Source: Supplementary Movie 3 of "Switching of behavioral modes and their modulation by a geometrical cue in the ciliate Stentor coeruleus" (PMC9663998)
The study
The authors film single cells of the large ciliate Stentor coeruleus, collected from fresh water in Hokkaido, in shallow chambers, and measure their shape, swimming and attachment. Earlier work described three shapes: droplet, cone and trumpet. The whole body is covered in cilia; at the edge of the oral region, closely packed cilia form membranelles, which together make up the ring-like membranellar band.

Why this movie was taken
It accompanies a supplementary figure on the beating of the membranellar band in cone-shaped and trumpet-shaped cells. It is a single-panel, greyscale, transmitted-light close-up, apparently unlabelled, with no fluorescent marker. No clock or scale bar is visible in the frames checked, and the available text does not give the frame rate or magnification for this movie. It is also not stated which shape is shown when, or whether all the cell surface in view belongs to one cell.

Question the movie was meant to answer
How do the cilia of the membranellar band beat, and how does their beating compare between cell shapes?

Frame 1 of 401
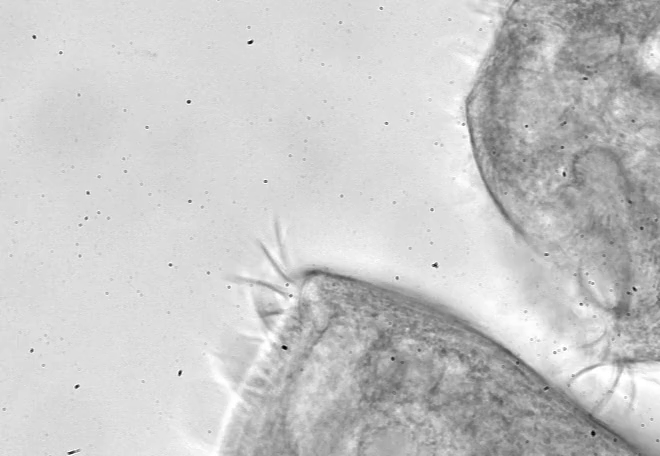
Stentor coeruleus is a single giant cell that swims and feeds with two sets of cilia. Short cilia in longitudinal rows cover the body, while at the oral rim, rows of long cilia beat together as plates, the membranelles. In Stentor generally, dynein motors bend these cilia, and neighbouring membranelles beat slightly out of step, so metachronal waves run along the band. The resulting flow propels a free cell, or draws food toward the mouth of an anchored one. This movie asks how that beat proceeds and whether it differs between cone and trumpet shapes.

The lower body carries its band along one edge: evenly spaced bases line the rim like a comb, and long, tapered membranelles fan out from its corner at different angles, as expected if neighbours are at different beat phases, though one frame cannot show beating or its direction. Its adjoining flank is smooth and taut, with no sharp contraction folds. The other body bears fine, short projections, probably somatic cilia, and longer curved ones near the gap between the two, probably more membranelles. The curved fold inside it may belong to the oral pouch. Whether these are two cells or two parts of one, and which shape each has, remains open.

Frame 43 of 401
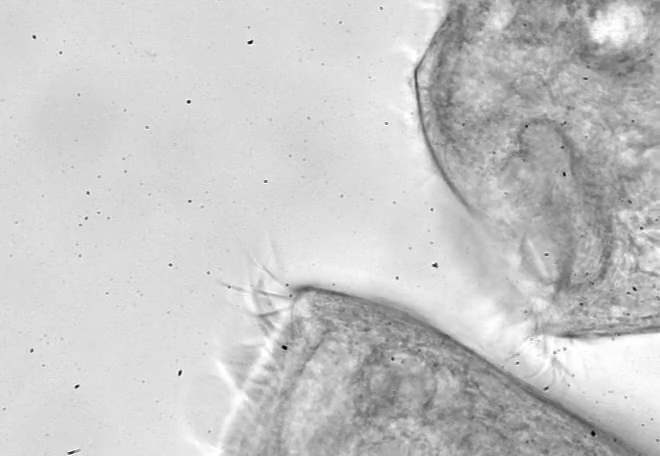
The membranelles are beating. On the lower cell's corner, straight plates lean up toward the flank, cross into a short, pale tuft and give way to new slim plates, each shifting only slightly from frame to frame. A front where plates bunch runs along the rim away from the flank, so neighbours act in succession, as in a metachronal wave. Dynein-driven bending is the likely motor. The upper cell's tip beats too.

The upper cell glides parallel to its neighbour's flank, toward that cell's oral corner, by about one membranelle length. The lower cell backs away from it, roughly at right angles to its own flank, by about a quarter of that. This relative motion cannot be stage drift and favours two separate cells. Both outlines stay smooth and neither shortens, so ciliary thrust explains the glide better than contraction, with chamber flow not excluded.

Fine, curved striations below the upper cell's fold change, and a comb-like band emerges along its far side. Both strengthen the oral pouch reading, with cilia probably lining the path to the mouth.

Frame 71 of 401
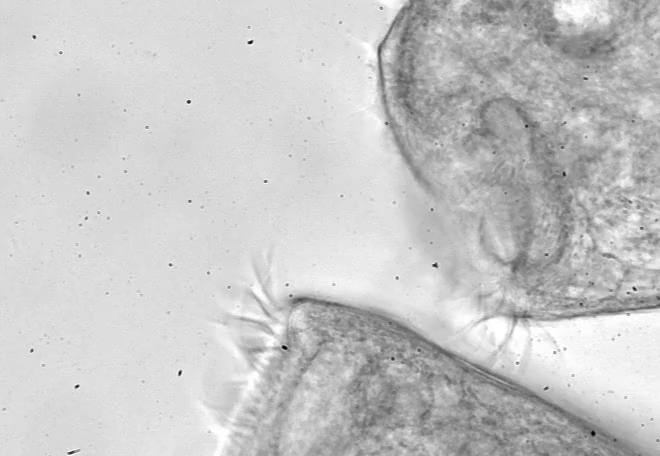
The upper Stentor keeps gliding parallel to its neighbour's flank, toward the lower cell's oral corner. Its fold, rim and clear vacuole-like region move together, so this is translation without noticeable rotation or contraction. Ciliary thrust remains the likely cause, though chamber flow could contribute.

The lower cell responds passively. It keeps backing away, and the part of its flank nearest the passing tuft, convex at first, straightens and begins to hollow. Water driven by the upper membranelles, or light contact with their tips, could press on this soft cortex. The fixed specks do not trace any flow, so the movie cannot say which.

Both bands are still beating. The lower cell's corner goes from a few spread spikes to a denser, more upright fan, while the membranelles at the upper tip splay into distinct curved plates, partly because they come into focus. Below the upper cell's fold, a short row of curved striations is clearer and changes pattern, probably membranelles or cilia working in the oral pouch.

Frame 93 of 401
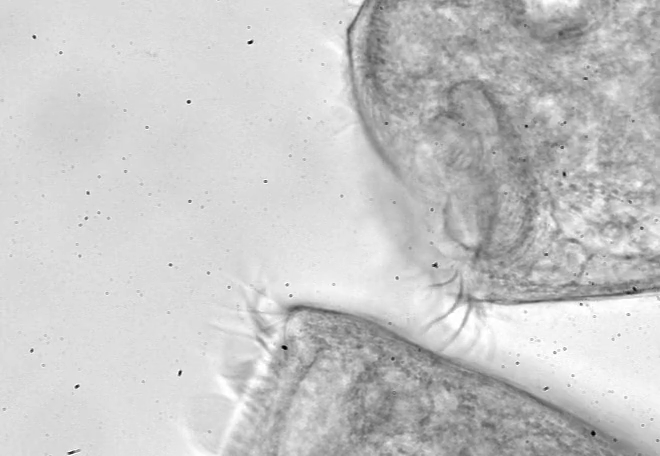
The upper Stentor presses a shallow hollow into its neighbour. As its beating tuft passes, the lower cell's flank dents inward just ahead of and beneath the membranelle tips, deepest near frame 86 at roughly a tenth of a membranelle length, and the dent has shifted toward the oral corner along with the tuft. The rest of that cell keeps its shape and backs away slightly, so this is local yielding of a soft cortex and not contraction. Flow from the membranelles is a plausible cause, but their tips overlap the flank in projection, so contact is also possible.

The upper cell glides on, its oral pouch, rim and vacuole-like region travelling together. The membranelles at its tip go from a wide radial splay to a more aligned set of curved plates.

Along the lower cell's rim, dark spikes alternate with pale, rounded lobes, probably groups of membranelles at different stroke stages. The front between groups again travels along the rim away from the flank, about one cycle (roughly 58 frames) after the previous one, which fits metachronal coordination.

The comb-like band beside the upper cell's pouch curves toward the tip tuft. The two are probably one membranellar band, which in Stentor spirals inward to the mouth.

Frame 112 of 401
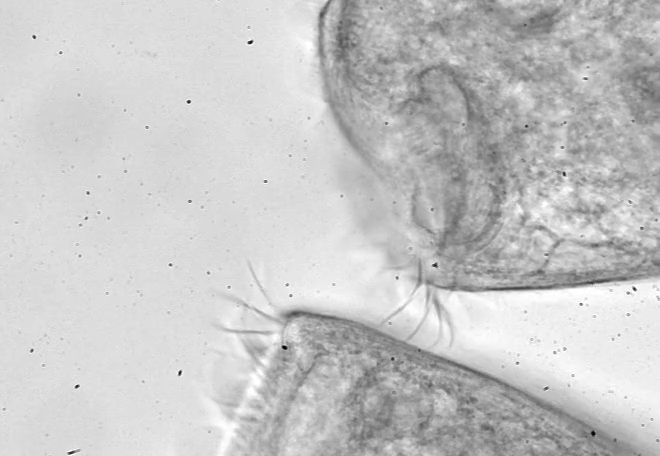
The dent in the lower Stentor's flank now grows shallower and lies closer to the oral corner, just behind the upper cell's passing membranelles, whose tips reach that flank in projection. By the end the flank is nearly straight. It relaxes as the upper cell draws away, so the neighbour's beating (by flow or light contact) probably caused it, and the cortex rebounds without contraction. The upper cell's pouch and oral tip advance together, while the lower cell backs away more slowly.

At the lower cell's corner, the membranelles open from an overlapping cluster into three long, nearly straight, well-separated spikes. The upper tip's membranelles also look slimmer and more separate. At its flank side, plates bunch near frame 108 as they did near frame 25, a gap of about 83 frames, whereas the lower cell's cycle takes about 58. That is a first hint of a slower cycle in the upper cell, but it rests on one repeat.

Curved lines beside the upper pouch converge on the tip, supporting one band leading inward. The clear compartments behind it travel with the cell and show no obvious emptying.

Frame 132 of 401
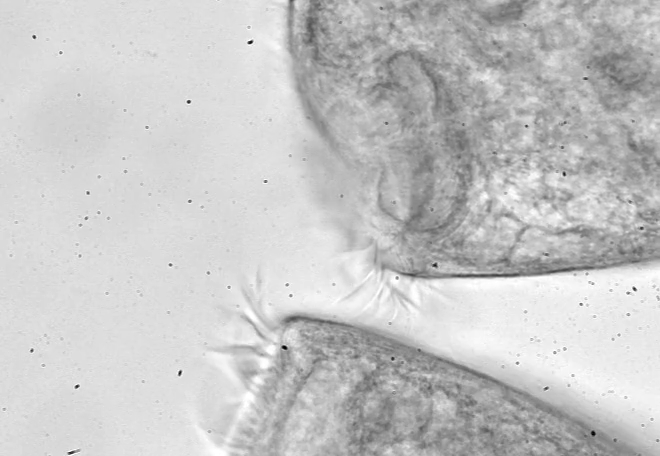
The upper Stentor keeps gliding along its neighbour's flank at an even pace. Its oral pouch, rim and vacuole-like compartments shift together, so the cell is still translating without contracting. The lower cell's oral corner retreats only very slightly, and the last of the hollow in its flank fades as the upper tuft moves past it.

The main change is in the membranelles. At the upper cell's tip, the slim plates that nearly reached the neighbouring flank become a shorter, more curved tuft, and a clear gap opens between them and that flank. The lower cell's straight spikes lean up beside its flank in turn, the one nearest the flank first, and end as bent, overlapping bundles, while a long curved plate arches out farther down its rim. Pale fringes appear on both tufts together, so a small focus shift probably contributes, and the shortening may be partly apparent.

Each plate moves only a few degrees per frame, so the sweep of individual membranelles is followed directly. Plates nearer the flank lead and those farther along the rim follow, the order expected of a wave running away from the flank.

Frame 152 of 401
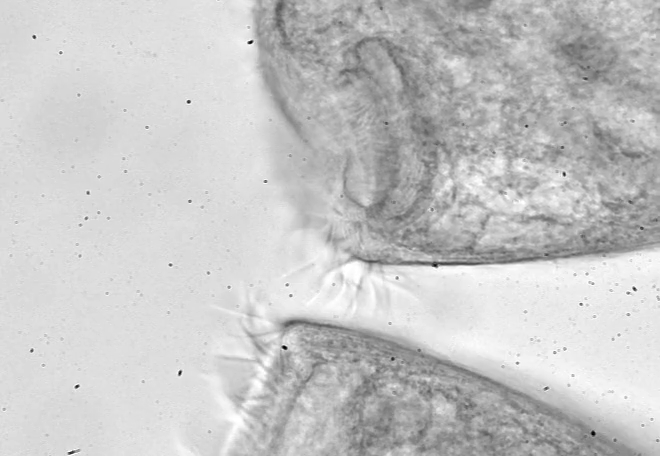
The upper Stentor keeps gliding toward its neighbour's oral corner, but its path also carries it away from that neighbour, so the gap between their flanks widens. Its pouch, rim and vacuole-like compartments shift together at an even pace, so ciliary thrust (or residual flow) still explains the motion better than contraction. With the tuft past, the lower cell's flank is smooth and gently convex again.

The two membranellar tufts now lie almost side by side. Their currents could interact there, but nothing traces the flow, and the glide shows no change as they approach. The upper tuft, short and curved before, passes through bundled forms to a wider fan of long plates. The previous shortening was therefore reversible, as expected from a stroke cycle or from focus, and not a loss of cilia. At the lower corner, upright spikes cross into a short tuft and new, outward-pointing plates appear beside it, so neighbours are at different stroke stages.

Fine radiating lines in the upper pouch are clearer, consistent with cilia lining it. Neither whole cell is in view, so strokes still cannot be assigned to a shape.

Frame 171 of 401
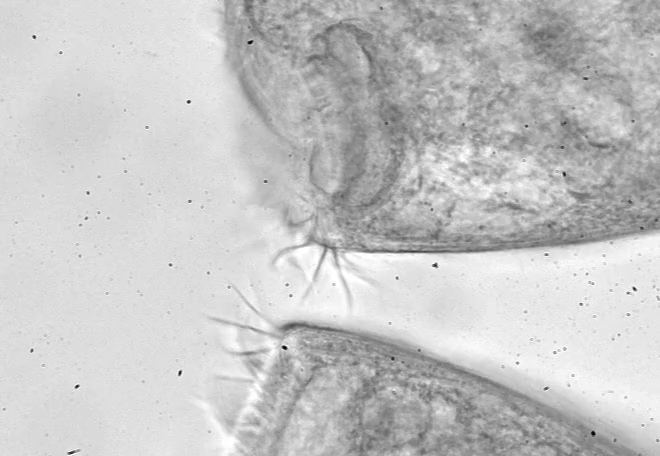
The membranelles of both Stentor cells now separate into distinct plates. On the upper cell, a diffuse fan narrows to a few slim plates, one hooked back toward the oral side while its neighbours point nearly straight into the gap. On the lower cell, the curled, overlapping bundles at the corner give way to well-separated, almost straight spikes, much as seen around frame 112. The straight arrangement therefore recurs after about 59 frames, one full dynein-driven cycle, since the plates can be followed smoothly in between. Both tufts also turn from pale to dark together, so focus probably explains part of their sharper look.

The upper cell continues its glide, now drawing nearly level with the lower oral corner as the gap widens further. Its pouch and granular cytoplasm travel with it, without obvious internal streaming or contraction. The pouch striations come and go and are fainter at the end, perhaps because they leave focus. Neither cell contracts, and neither whole outline is in view, so the beat cannot yet be tied to a cone or trumpet shape.

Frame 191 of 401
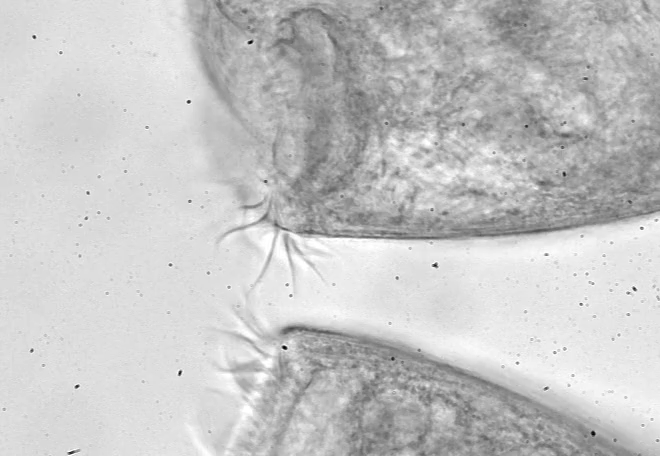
The upper Stentor finishes drawing level with its neighbour's oral corner, gliding evenly while the gap between their flanks widens. Its pouch and granular cytoplasm travel together without contraction. One long membranelle from its tip now reaches the outer membranelles of the lower cell, so the two fans meet, at least in projection. Neither body slows abruptly, recoils or contracts, so there is no sign that a touch, if real, triggered a response.

At the lower corner, straight, separate plates gradually bend and merge into curled bundles. The same straight-to-bent sequence followed frame 112, one cycle of about 59 frames earlier. The upper fan stays dark and distinct while the lower one softens, so a shared focus shift alone does not explain the change. The upper fan keeps a similar spread because its plates take turns: each sweeps from the oral side toward its own flank and the next moves into its place about 10 frames later. This relay is metachrony in the upper cell too, and in both cells the extended plates sweep toward the cell's own flank, as a stroke pushing water rearward would.

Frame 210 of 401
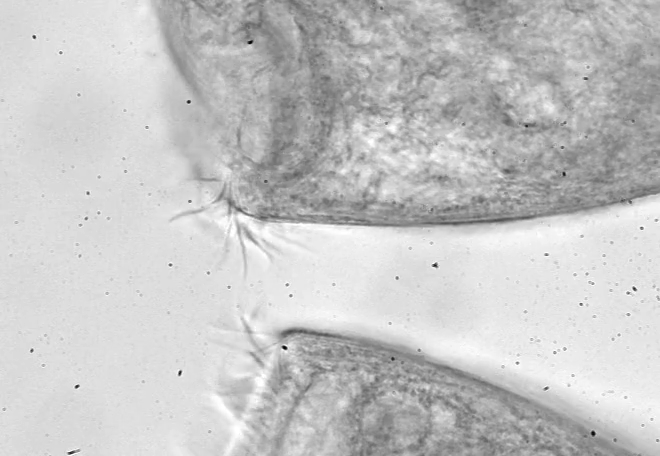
The upper Stentor keeps gliding at an even pace and moves past level with its neighbour's oral corner, while the gap between their flanks widens. Its pouch and cytoplasmic granules advance almost together, so ciliary thrust or residual flow still explains this better than contraction. Fine lines just under its flank, probably the cortical rows of cilia and pigment typical of Stentor, stay parallel without bunching, as expected in an extended cortex.

The two fans separate, and neither cell recoils or contracts afterwards, so any contact was brief or only apparent. Near frame 196 the upper tip's flank-side plates bunch into a tighter bundle, while new ones reach out on the oral side. Such bunching came before near frames 25 and 108, so the upper cycle takes about 80–90 frames against about 60 in the lower cell. The upper membranelles thus appear to beat more slowly, unless the band is turning past the edge of the cell and stretching the apparent cycle. On the lower corner, curled plates become a shorter, crossed tuft, on schedule for its own cycle.

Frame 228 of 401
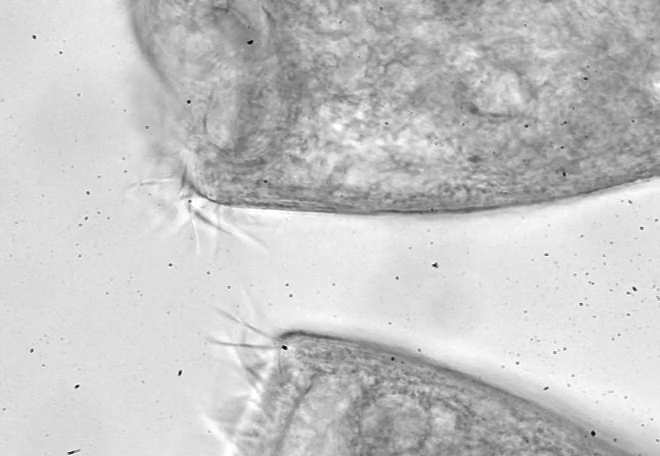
The two Stentor cells now look clearly different in how freely they move. The lower cell beats its band yet its body hardly shifts, so it is probably held, by a holdfast out of view or by the shallow chamber. The upper cell still glides past and away, now about a quarter to a third faster than at the start, perhaps because it is clear of its neighbour. Its oral end also lifts slightly more than its vacuole-like region, so it is turning by about half a degree away from the neighbour. Its tuft turns pale and fringed while the lower plates sharpen, so focus also differs between them.

On the lower corner, the short, crossed tuft gradually opens into two long, nearly straight plates beside curved neighbours. A straight arrangement also appeared near frames 112 and 171, so the stroke recurs at even intervals of 57–59 frames, with every intermediate position visible. The upper fan stays spread, but its defocus prevents a fair comparison of stroke shape between cells.

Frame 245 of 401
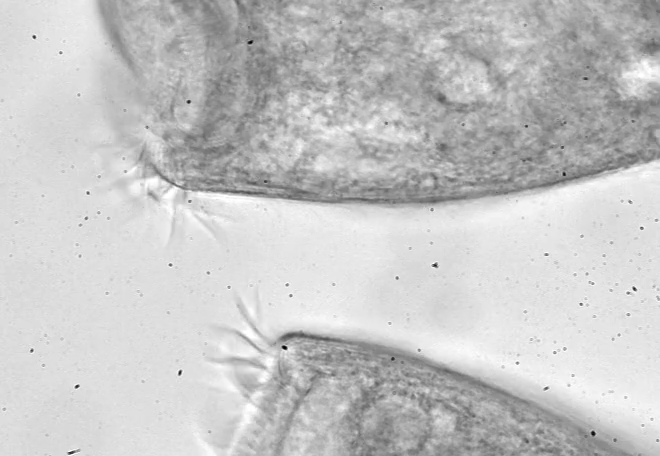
On the lower Stentor, the corner membranelles pass from two long, nearly straight, outward-pointing plates to a fan of several more evenly spaced, curved ones. The plate nearest the flank swings upright first, within about 15 frames or a quarter of the cycle, the next follows roughly 12 frames later, and the tips curl by the end. Neighbours therefore hold a graded series of angles, each dynein-driven plate beating slightly behind the one nearer the flank. This is metachrony, with the crest running along the rim away from the flank while the plates themselves sweep toward it. The fast, extended sweep is probably the effective stroke, and the curved, crossed plates seen between sweeps the recovery.

The upper cell keeps gliding evenly past and away, and its oral end continues to swing very slowly away from the neighbour. Its tuft still reaches toward the gap but remains pale and fringed, too defocused for a fair comparison of stroke shape. Neither cell contracts, and the lower body stays put while its band beats, consistent with being held.

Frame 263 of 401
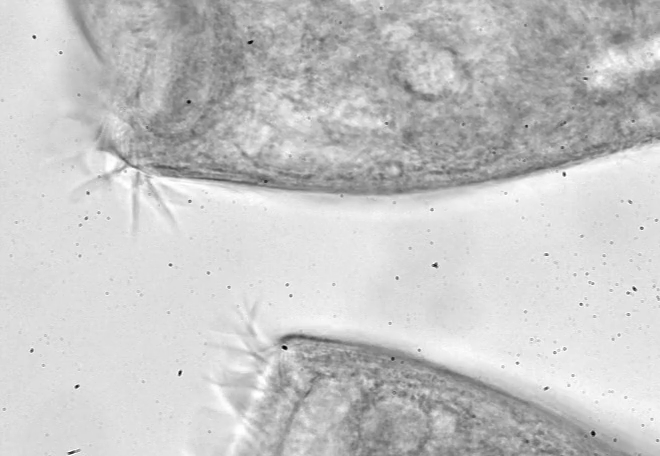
The upper Stentor glides on past and away while its oral end keeps swinging very slowly away from the neighbour. The vacuole-like compartment and a small cortical vesicle move together without changing size, and the oral end lifts a little more than they do, a turn of about half a degree. The clear streak behind the compartment only enters further into view with the cell, so it is not a filling vacuole. Lying in line, the two may instead be nodes of the macronucleus, which in Stentor coeruleus shows unstained as a string of clear beads (PMC10374459).

The upper membranelles regain definition: a curved, fringed tuft becomes a few separate, nearly straight plates fanning into the gap. Meanwhile the lower cell's curved fan becomes thinner, forked and crossed, with its long straight plates gone, as after frames 132 and 191 and so at the expected point of its 60-frame cycle. Both bands keep beating, but focus favours opposite cells at different times, so differences in stroke form cannot be assigned to shape.

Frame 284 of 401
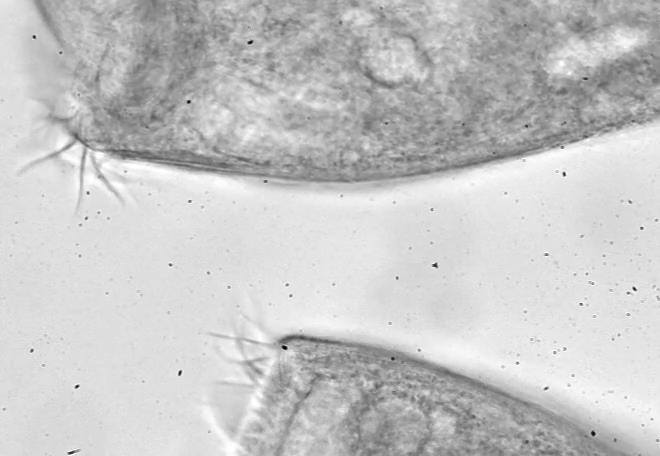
The upper Stentor glides on and keeps turning very slowly, its oral end lifting away from the neighbour by about half a degree. The pouch-to-compartment distance stays constant to within about a thousandth, so the oral end is not extending. The tip's outline creeps ahead of the pouch behind it, which slight rolling of the body could explain. The clear compartment and the clear streak behind it advance together and keep their size, the compartment's rim simply sharper, so neither fills nor empties.

The upper tuft comes into focus as a few slim, well-separated plates. One hooks back on the oral side, straightens and sweeps toward the gap, and another hooked plate takes its place about 10 frames later, so membranelles act in relay. Plates bunch at the flank side again near frame 281, about 85 frames after the previous time, against a lower-cell cycle of about 61. The upper cell's cycle thus still appears the longer, although rolling could stretch it. On the stationary lower cell, the crossed plates rearrange late, and one long, nearly straight plate points outward from the corner, as at this stage of earlier cycles.

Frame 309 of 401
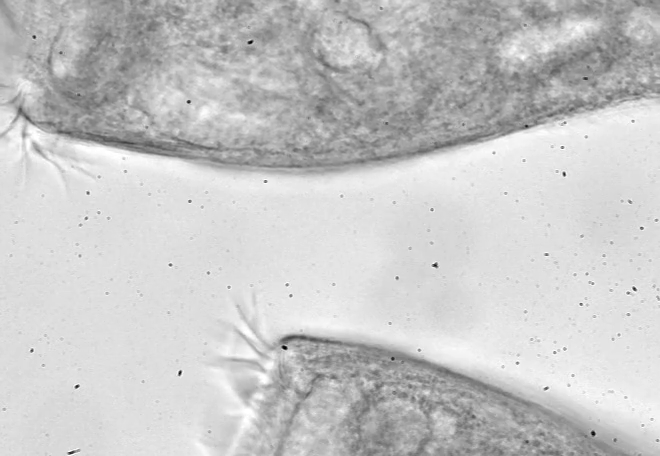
The stationary Stentor's corner membranelles repeat their graded sequence. The outward-pointing plate is joined by one leaning up beside the flank, then a second and a third stand up next to it, ending as a fan of upright and bent plates. The plate nearest the flank always leads and each neighbour follows about 12 frames later. The same order ran up to frame 245, one cycle of about 61 frames before. This confirms neighbours beating out of step, with the crest passing along the rim away from the flank. Successive crests lie about one membranelle length apart, as seen in projection.

The upper cell keeps gliding away at the same pace, its oral end still swinging slightly away from its neighbour. The tip-to-compartment distance hardly changes, so this is turning and not extension, and the compartment stays about the same size. The tip's slim plates become softer, swept-back strands while the tuft starts to leave the field, so a fair comparison with the lower band is becoming harder.

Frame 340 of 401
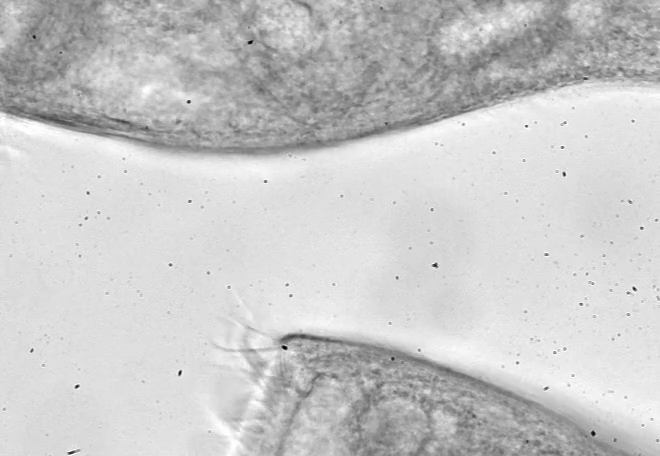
The upper Stentor carries its oral tuft out of view while keeping the same even glide. Its pouch fold, clear compartment and clear streak travel together toward the oral end, and a third, rounder clear body follows in the same line. Such a row fits the beaded macronucleus of Stentor better than separate vacuoles, though nothing here stains DNA. The compartment lifts very slightly more than the streak, so the slow swing of the oral end probably continues. A fine, layered fringe borders the hind part of its flank, probably beating somatic cilia that could supply thrust, though single strokes are not resolved. More of that flank enters view and curves inward behind the broad front. Nothing bunches or shortens there, so this is probably existing body shape or a gentle bend, not contraction.

The stationary cell's upright membranelles become a shorter, crossed tuft, then mostly slim, curved plates, two of them long and reaching outward. This is the recovery half of its cycle at the corner, while the crest that passed there travels on along the rim away from the flank. With the upper tuft gone, only one band remains to watch.

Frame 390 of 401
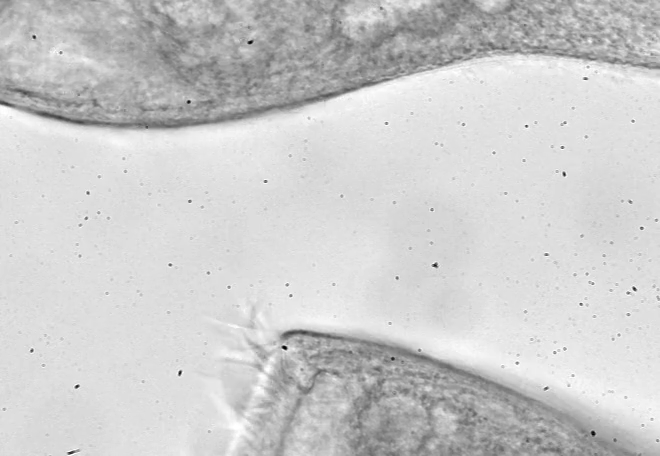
The stationary Stentor's corner membranelles go through their graded sequence again: long outward plates lean up beside the flank, open into an upright fan and end as a short, pale, crossed tuft. Similar fans stood near frames 245 and 309, and this one peaks near 367–373, so one cycle takes about 60 frames. Every step in between is smooth, so this is the beat as filmed, and the crest again leaves the corner along the rim away from the flank. Over the movie the cycle has lengthened by only about 5%, so the rhythm is steady. Its body now drifts very slightly back toward where the upper cell passed.

The upper cell glides on without contracting. The hump and hollow of its flank and the clear streak inside travel nearly the same distance, so any remaining swing is too small to see. Behind the hollow the flank broadens again, an existing contour carried into view. The thin fringe along it persists, probably somatic cilia helping to propel the cell. With only one band visible, shapes still cannot be compared.

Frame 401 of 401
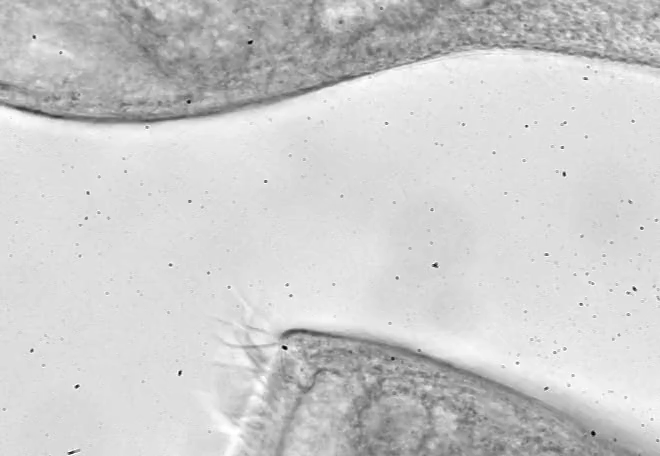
The stationary Stentor's membranelles enter the next phase of their cycle: the short, pale, crossed tuft opens gradually into slim, curved plates, with one leaning up and others reaching outward from the oral corner. The same order, fan to crossed tuft to slim plates, ended near frame 340, one cycle of about 60 frames earlier. In other work Stentor membranelles beat at about 16–21 Hz (PMC7017328). If that holds here, the movie was recorded at roughly 1,000 frames per second and all of it spans less than half a second, so its calm look comes from slowed playback.

The upper cell's flank and clear streak again travel together with the contour preserved, consistent with ciliary propulsion and not contraction.

The movie ends supporting a regular beat with neighbours out of step and a wave running along the rim away from the flank. The two bands differed in cycle length, but which shape each cell had stays unknown.

